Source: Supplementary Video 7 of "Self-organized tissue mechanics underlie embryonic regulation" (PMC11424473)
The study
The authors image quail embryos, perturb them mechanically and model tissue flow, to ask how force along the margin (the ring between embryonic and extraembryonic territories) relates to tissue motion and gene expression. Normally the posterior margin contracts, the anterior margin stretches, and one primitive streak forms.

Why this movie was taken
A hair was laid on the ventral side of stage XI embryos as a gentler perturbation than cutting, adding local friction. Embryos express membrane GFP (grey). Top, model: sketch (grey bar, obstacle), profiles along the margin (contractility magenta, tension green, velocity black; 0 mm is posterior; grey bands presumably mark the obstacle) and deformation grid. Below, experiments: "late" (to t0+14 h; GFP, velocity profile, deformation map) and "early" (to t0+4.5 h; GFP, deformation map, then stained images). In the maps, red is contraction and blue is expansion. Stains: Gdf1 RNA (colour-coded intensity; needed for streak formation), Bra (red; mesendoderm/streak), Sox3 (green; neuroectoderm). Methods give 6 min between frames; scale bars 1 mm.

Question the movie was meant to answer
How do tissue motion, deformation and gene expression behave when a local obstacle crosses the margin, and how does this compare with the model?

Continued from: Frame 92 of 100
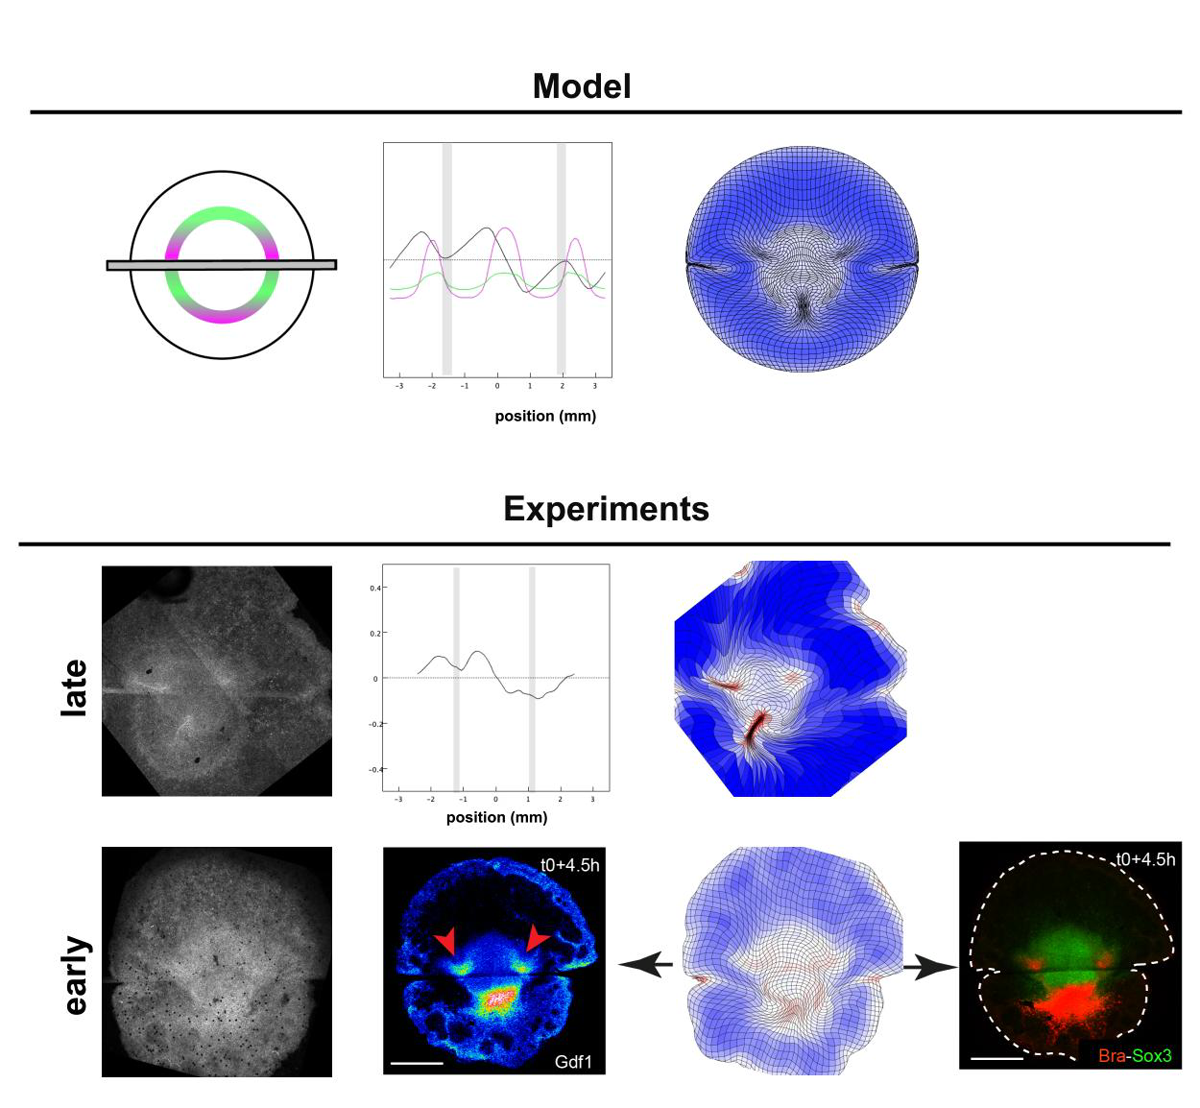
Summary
The margin of the quail blastoderm is a contractile ring whose posterior normally shortens, stretching the rest and giving one streak. A hair across it adds local drag. From the start, both flanks of the late embryo converge on the posterior and slow near the hair without stopping; by frame 37 only one flank keeps a clear slow point. By frame 25 (about 2.4 h at 6 min per frame), the early embryo has two faint contracting patches just anterior to the hair as well as a posterior domain. To frame 45 (about 4.5 h) the posterior domain keeps strengthening, while the patches level off, become unequal and are joined by a thin strip across the midline. Its endpoint stains show Gdf1 and Bra at the two flank sites. In the late embryo, contraction is one central-to-posterior domain to about frame 60. By frame 67 it is a posterior focus with a weak remnant on one flank. A patch then appears on the other flank, equals the remnant by frame 79 and overtakes it, so that by frame 92 there is an oblique posterior band and one flank band. Extraembryonic tissue expands throughout. From frame 54 the late embryo's displayed motion per frame roughly doubles, consistent with about 13 min per frame, which places frame 79 near 11 h and frame 92 near the stated 14 h.

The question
The movie answers partly. Local drag slows margin motion (frames 1 to 45), and contraction appears just anterior to the hair (early, frames 25 to 45; late, from about frame 73). Gdf1 and Bra mark corresponding flank sites in the early embryo (frames 55 onward). Intact embryos in the same study's Supplementary Videos 1 and 2 have one smooth velocity peak per flank, one posterior contraction focus and one Gdf1 and Bra domain, so the slow point and extra sites belong to the hair. The model predicts three contracting sites and their positions well, but it uncouples flow more strongly and stays nearly symmetric. The movie does not establish cause: tension and contractility are calculated only in the model, late velocity is held after frame 45 and the model after frame 81, and staining is a single endpoint. In Supplementary Video 2, intact embryos given H1152 lose both the contraction pattern and the localised Gdf1, and calyculin A broadens Gdf1, which supports a mechanical influence but was not tested under a hair. Passive crowding of Gdf1-expressing cells remains possible. Each experiment here shows one embryo.

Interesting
1. The late embryo's flanks respond unequally. Tissue tracking indicates that the flank with the persistent slow point later made the band, although the other flank contracted anterior to the hair first. Strong local drag may therefore decide which site matures rather than which starts. Moderate confidence in the flank match, low in the cause. Vary hair contact or weight on one flank, and compare slowing with later Bra across many embryos.

2. Gdf1 and Bra mark both flank patches in the early embryo although contraction there is modest and unequal, while the contracted strip between them stays low in Gdf1 and keeps Sox3. Accumulated strain alone does not predict fate, so margin cells may be specially competent, or expression may precede contraction. Moderate confidence in the pattern, low in the order. Image a live Gdf1 or Bra reporter with strain, and inhibit myosin after placing the hair.

3. The weaker late patch is bright in membrane GFP despite little accumulated contraction, and it lacks the sharp line seen along the two bands. Tissue might thicken or cells ingress there without much area loss, although the image seam limits confidence to low. Test with optical sections, single-cell tracking, and Bra and basement-membrane staining at the late endpoint.

